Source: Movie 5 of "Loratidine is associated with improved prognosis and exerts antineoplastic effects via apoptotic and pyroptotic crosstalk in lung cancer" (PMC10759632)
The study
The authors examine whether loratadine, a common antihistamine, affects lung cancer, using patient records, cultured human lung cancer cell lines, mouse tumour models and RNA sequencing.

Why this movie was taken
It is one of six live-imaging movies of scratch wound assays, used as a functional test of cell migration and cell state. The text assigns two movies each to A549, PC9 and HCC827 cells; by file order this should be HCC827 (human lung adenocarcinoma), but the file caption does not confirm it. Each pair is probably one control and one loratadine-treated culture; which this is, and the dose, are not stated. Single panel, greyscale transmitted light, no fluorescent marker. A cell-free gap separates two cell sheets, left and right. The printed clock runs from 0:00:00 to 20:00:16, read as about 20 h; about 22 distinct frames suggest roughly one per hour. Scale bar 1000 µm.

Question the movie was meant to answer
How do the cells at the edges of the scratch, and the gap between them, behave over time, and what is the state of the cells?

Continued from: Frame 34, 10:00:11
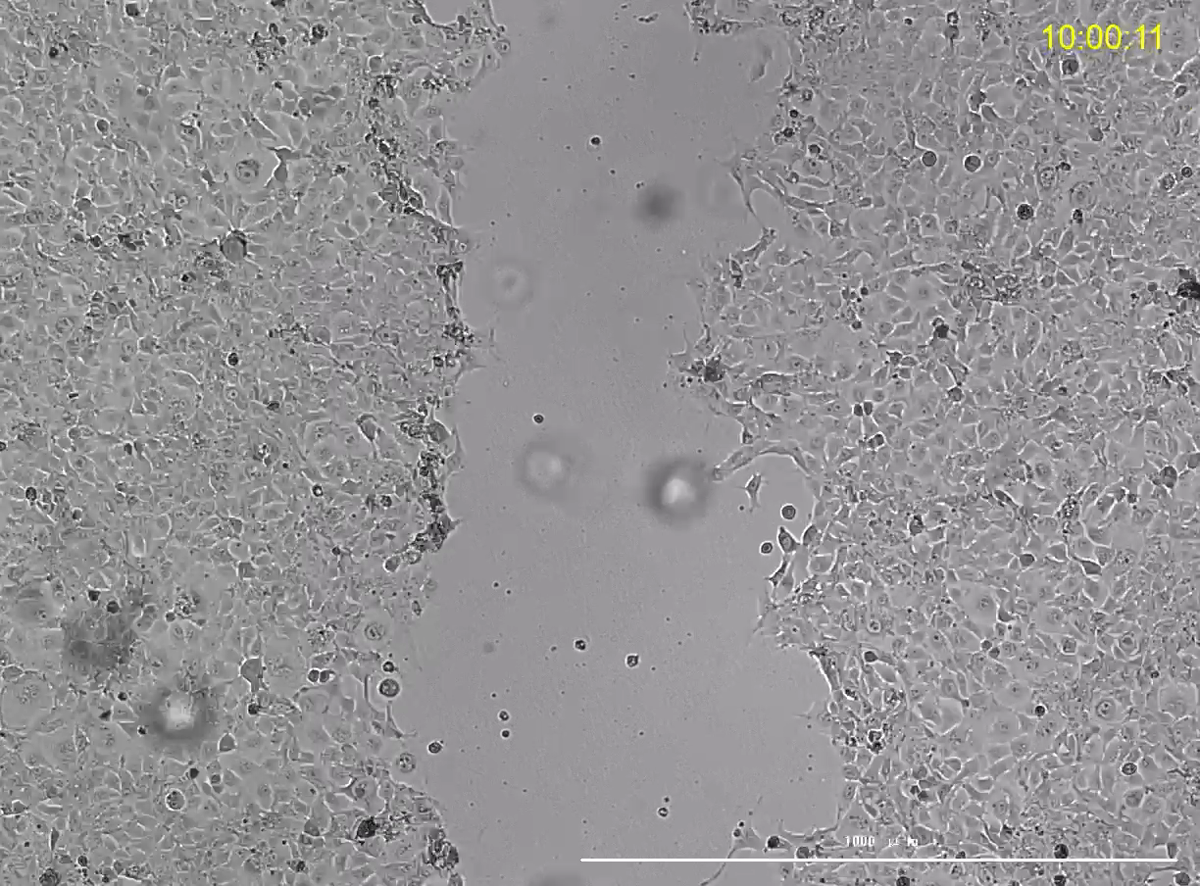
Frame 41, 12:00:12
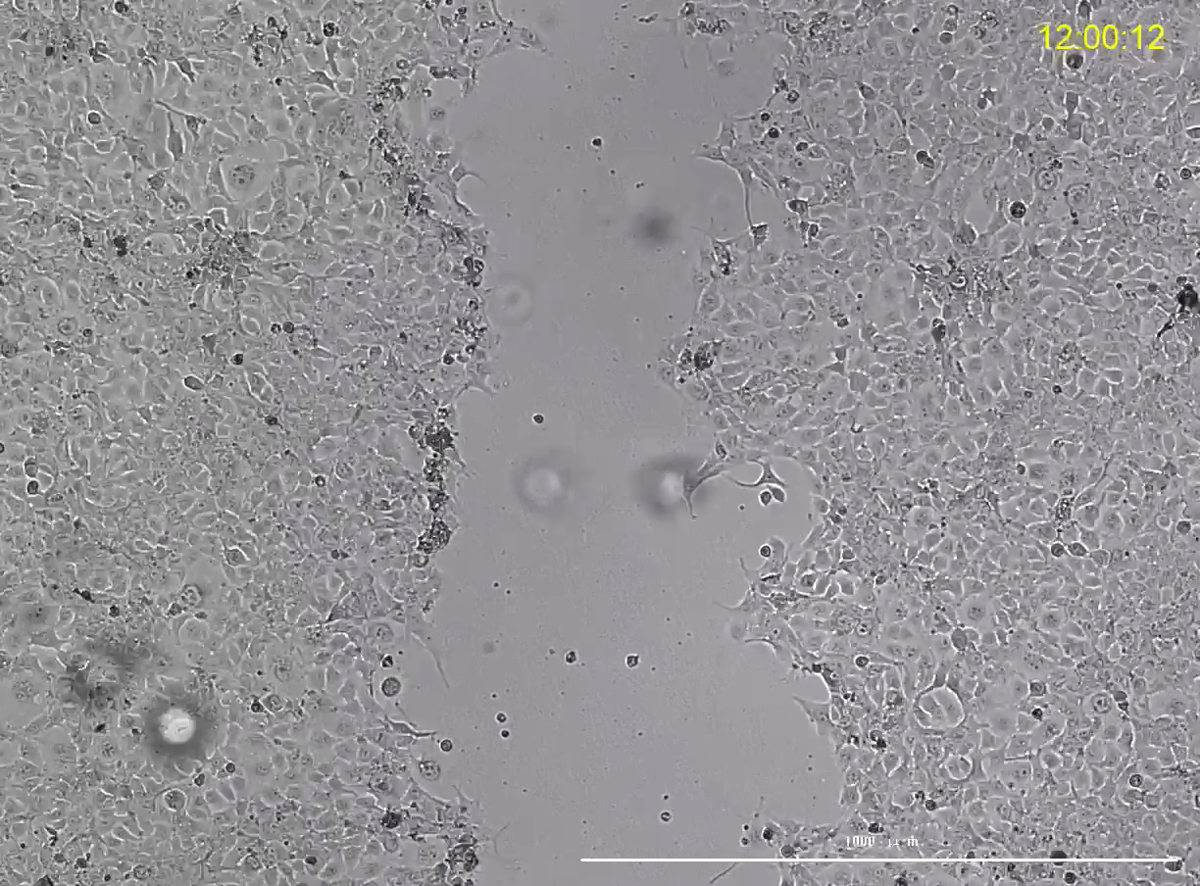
The two sheets now advance more evenly. The left sheet gains roughly 30 to 40 µm across part of its upper half and near the bottom, and extends two new slender processes. Its mid-margin granular band barely moves and condenses into dark clumps. These are probably dying cells or debris, and poor traction there may explain the local stall.

On the right, the lobe gains only about 30 µm, but a cell above it stretches into a branched shape. Its front reaches about 60 µm farther while a long, taut tail holds it to the sheet, so protrusion outpaces rear release. Lower down, a pointed group gains about 40 to 50 µm.

Below the lobe, the curved arm contracts into a spindle cell. The free angular cell extends processes and appears to recontact its neighbours, so losing contact did not stop it moving. Beside it, the cell that had rounded up is replaced at 11 h by two smaller touching cells, which begin to taper apart at 12 h. The other nearby cells are all still accounted for, so this is most probably a division at the edge of the gap rather than two cells meeting.

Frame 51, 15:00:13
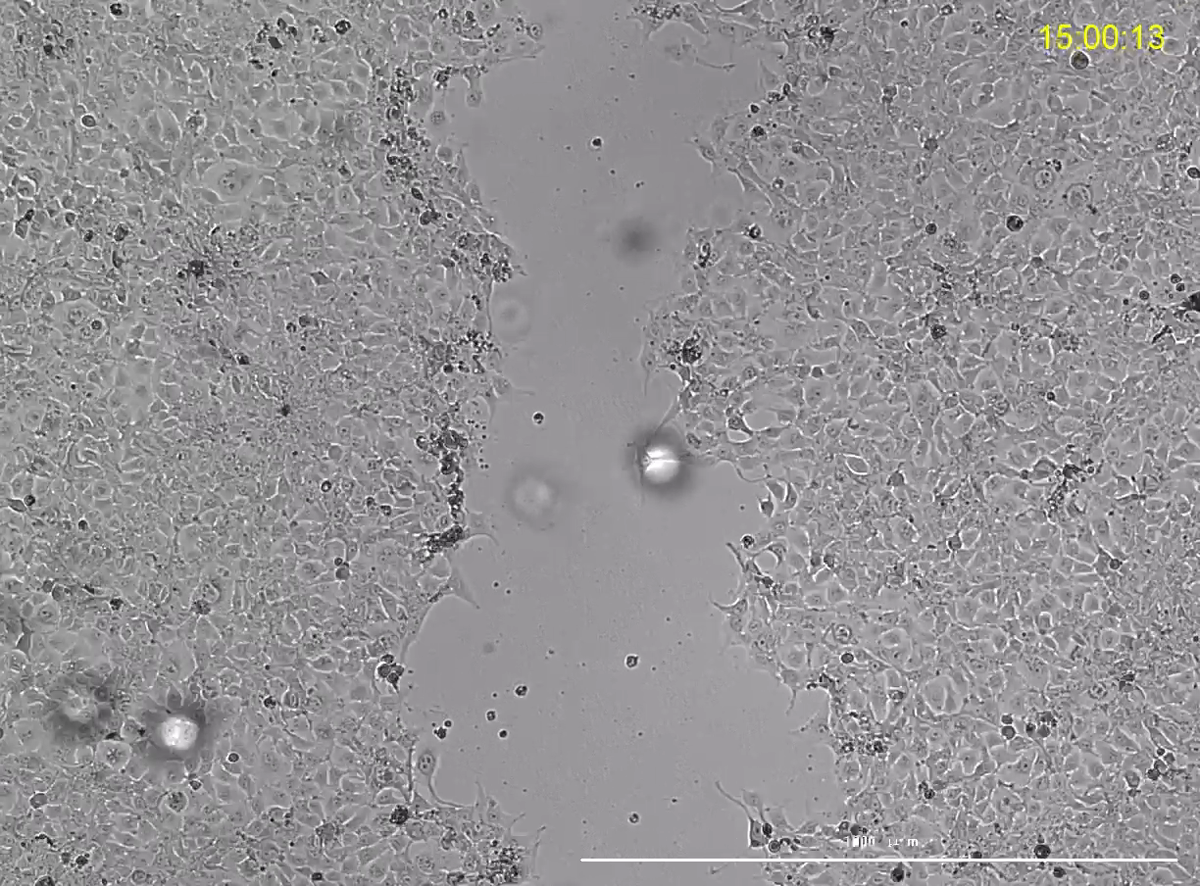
The right sheet is now repairing its cohesion as it closes the gap. Below the lobe, cells fill the bay around the once-free angular cell and the two daughter-like cells beside it, moving the edge there by about 80 µm. The pair become angular and spread, so both are viable and adherent, as expected of daughters after mitosis. Above the lobe, the long tail is lost and cells fill the space behind the leader, whose front barely advances; followers catch up instead. The lobe gains about 25 µm. A floating object hides part of the spindle cell.

The left sheet advances unevenly, by up to 60 µm beside the lobe. Its granular band moves again, about 15 to 25 µm in three hours, but flat cells spread past it. Farther down, the slender process disappears and the edge draws into a smooth arc beneath a triangular cell, probably tensioned between adhesive anchors. Near it, a large rounded cell briefly becomes angular, rounds again and by 15 h is several dark, compact pieces. That suggests death, although a faulty division is also possible. The gap is about 250 µm beside the lobe, but still roughly 600 to 660 µm lower down.

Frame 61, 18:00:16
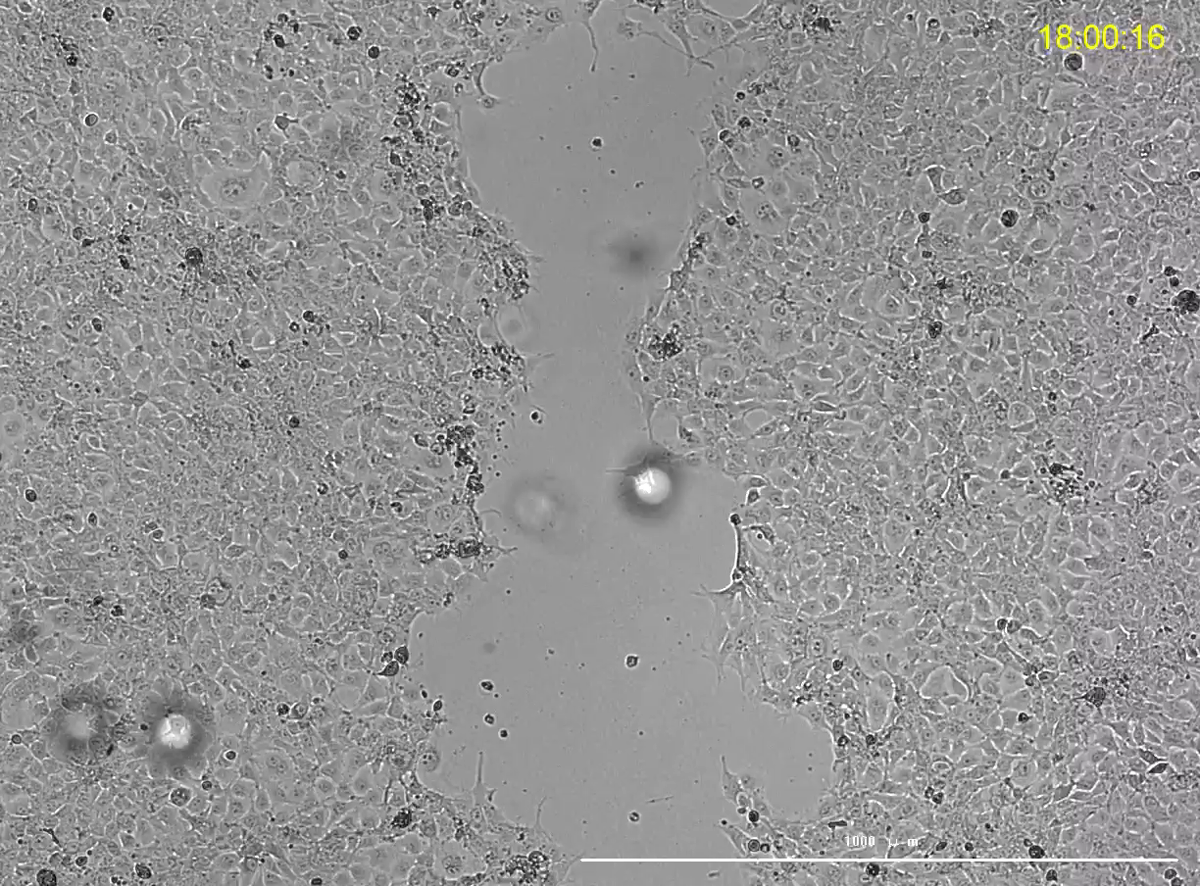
The sheets keep closing the gap, and the left now contributes strongly as well. Opposite the lobe, its cells gain about 45 to 60 µm with thin spikes ahead, while the lobe itself gains roughly 25 µm, narrowing the gap there to about 165 µm. The granular band moves a further 10 to 25 µm with the front, so it slows the sheet without anchoring it; living neighbours probably carry it.

On the right, followers fill the bay behind the upper leader, leaving a straighter edge. Lower down, flat cells advance about 50 to 80 µm, while above them the margin draws into a bright, taut strand between cells, consistent with strong contraction between adhesions. The left arc's triangular cell is no longer distinct as the sheet fills in around it.

At the top, an elongated cell that stood at the front of the right-hand cells at 17 h has moved about 50 µm across the gap, and a thin lamella from the left sheet now appears to meet it. This is the first apparent contact between the two fronts. Collective motility therefore persists at 18 h, though the lower gap remains about 500 to 640 µm wide.

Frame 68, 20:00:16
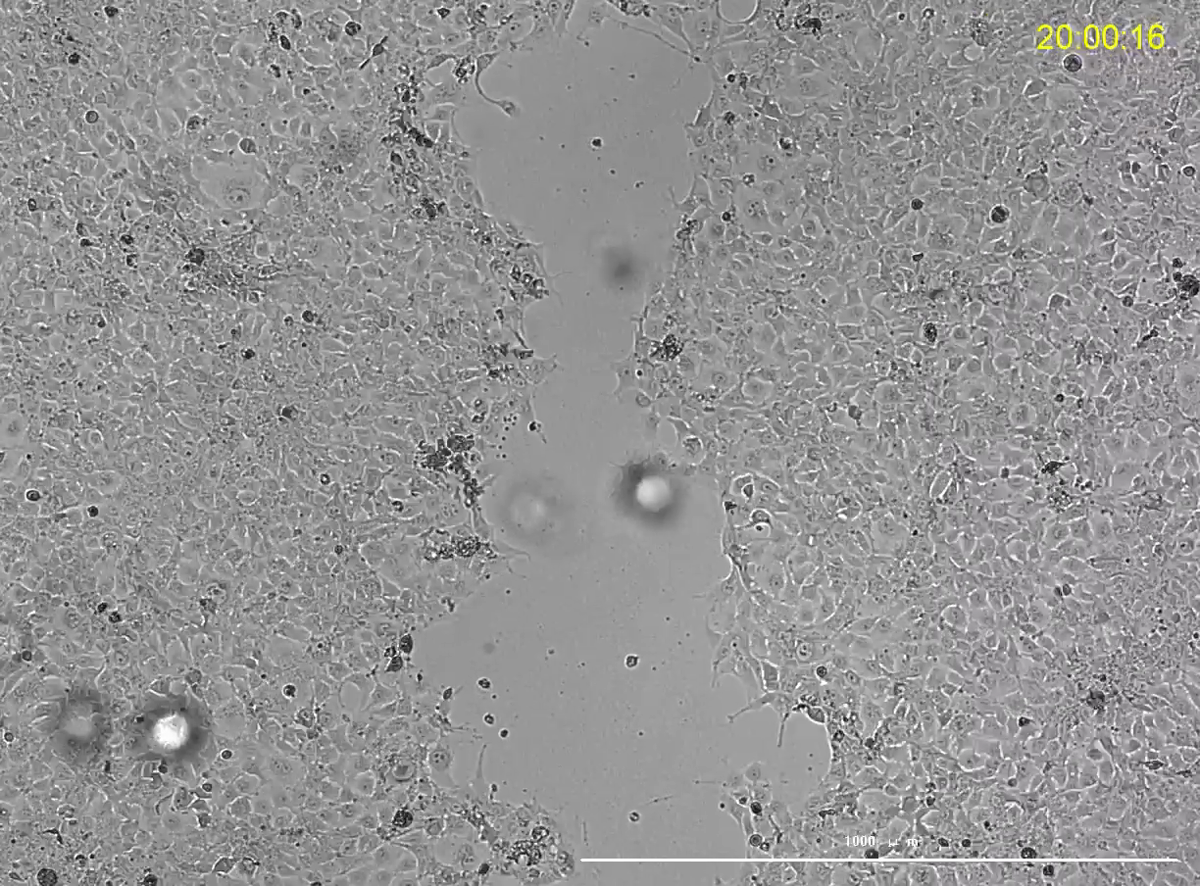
The sheets still migrate at 20 h, but unevenly and mostly more slowly than in the first two hours: the mean gap closes at about 14 µm/h, against nearly 60 µm/h at the start. Beside the lobe both sides gain roughly 10 to 25 µm, leaving about 120 µm of open substrate. Above the left arc, flat cells gain about 10 to 30 µm, and below it a large flat cell spreads about 40 µm into a bay.

At the top, the elongated cell now lies against the left sheet, and a cleft of some 30 to 50 µm separates it from the right-hand cells. The meeting of the fronts therefore changed which sheet this cell lies against without sealing the gap.

Tension is being redistributed along the edges. On the right, the bright, taut strand is replaced by a flatter margin as cells fill in around it, suggesting its contraction was temporary. In the left granular band, a small cell-free pocket opens at 19 h beside an arched cell, then gives way to a compact dark clump by 20 h, probably by local contraction of dying cells or debris.

Most cells remain flat and cohesive, so the sheets look largely viable. Crawling probably dominates closure, with division adding some cells. The lower gap remains roughly 500 to 550 µm at its widest. The treatment is not stated, so loratadine's effect cannot be judged from this culture alone.

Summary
Cells at a scratch margin lose neighbours on one side and crawl into the open space, probably by Rac-driven actin protrusion and integrin traction, while junctions pull followers along. In other epithelia, leader cells show raised Rac1 activity and draw their neighbours forward [PMC9091983]. Here, both sheets advanced within 2 h, too soon for division to explain it, and the mean gap fell from about 860 µm to 655 µm by 4 h and 320 µm by 20 h. Closure slowed from nearly 60 µm/h to about 15 to 25 µm/h. The left sheet kept a broad front, slowed locally by a granular band. The right sheet sent out pointed, leader-like cells from 3 h, which followers built into a lobe by 5 to 8 h. Pulling sometimes exceeded cohesion: cells or bridges separated at 4, 6 and 10 h, then followers filled the edge by 15 h. Cells probably divided during migration: rounded cells became touching pairs in the sheets at 6 h and in the gap at 9 and 11 h. From 12 h the left sheet contributed more. At 20 h the gap was about 120 µm beside the lobe, with a cleft of only 30 to 50 µm at the top, but 500 to 550 µm remained lower down.

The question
The movie answers partly. Edge cells migrate collectively, remain mostly cohesive and narrow the gap without fully closing it: compare 0, 4, 8, 12 and 20 h. Advance is uneven. The right sheet's upper half gains strongly after 4 h, while stretches of both lower margins gain little. Most sheet cells stay flat and attached, so they look largely viable. Individual cells probably die: one in the lobe becomes blebbed and granular at 6 h, and dark clumps persist to 20 h. Death type, proliferation rate and epithelial–mesenchymal state are not measured, and HCC827 is not confirmed.

Treatment is not labelled, but the likely partner (Additional file 6, similar cells, same clock) behaves very differently. Its gap narrows from about 890 to 735 µm in 4 h, then stalls near 750 µm, while cells retract, become granular and open growing holes in the sheets. In Additional files 1 to 4 too, the second movie of each pair shows sheets breaking into rounded or shrunken cells. Loratadine reduces viability of HCC827 and other lung adenocarcinoma lines and induces apoptosis in some of them [PMC11819771]. This culture is therefore probably the control. If so, the drug's effect on closure would include loss of sheet integrity and perhaps viability, not motility alone.

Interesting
1. *Leaders differ in recruiting followers.* The lobe drew in many cells, but a lower spike at 8 h recruited none and mostly retracted by 10 h. Junction strength or traction may decide this. I am confident of the pattern, but not of the cause. E-cadherin and actin imaging, traction microscopy and laser ablation of leaders could test it.

2. *Detached cells stay competent.* A cell that left the right sheet by 4 h rounded at 8 h, was a touching pair at 9 h and a flat cell by 10 h. A free angular cell at 10 h appeared to recontact neighbours by 12 h and lay within the refilled edge by 15 h. This suggests temporary junction loss, with survival and division, rather than a stable mesenchymal change. Confidence is good for division, moderate for the rest; a junction reporter, a histone label and frames every few minutes would help.

3. *The granular band slows the front but is not fixed.* It moved less than 10 µm from 10 to 12 h, then 30 to 40 µm by 18 h. Living cells may carry damaged cells or debris. The delay is fairly clear, the carrying less so. Annexin V with a membrane-impermeant dye would show cell fate, and a cleaner scratch or gentle washing would test whether the band causes the delay.

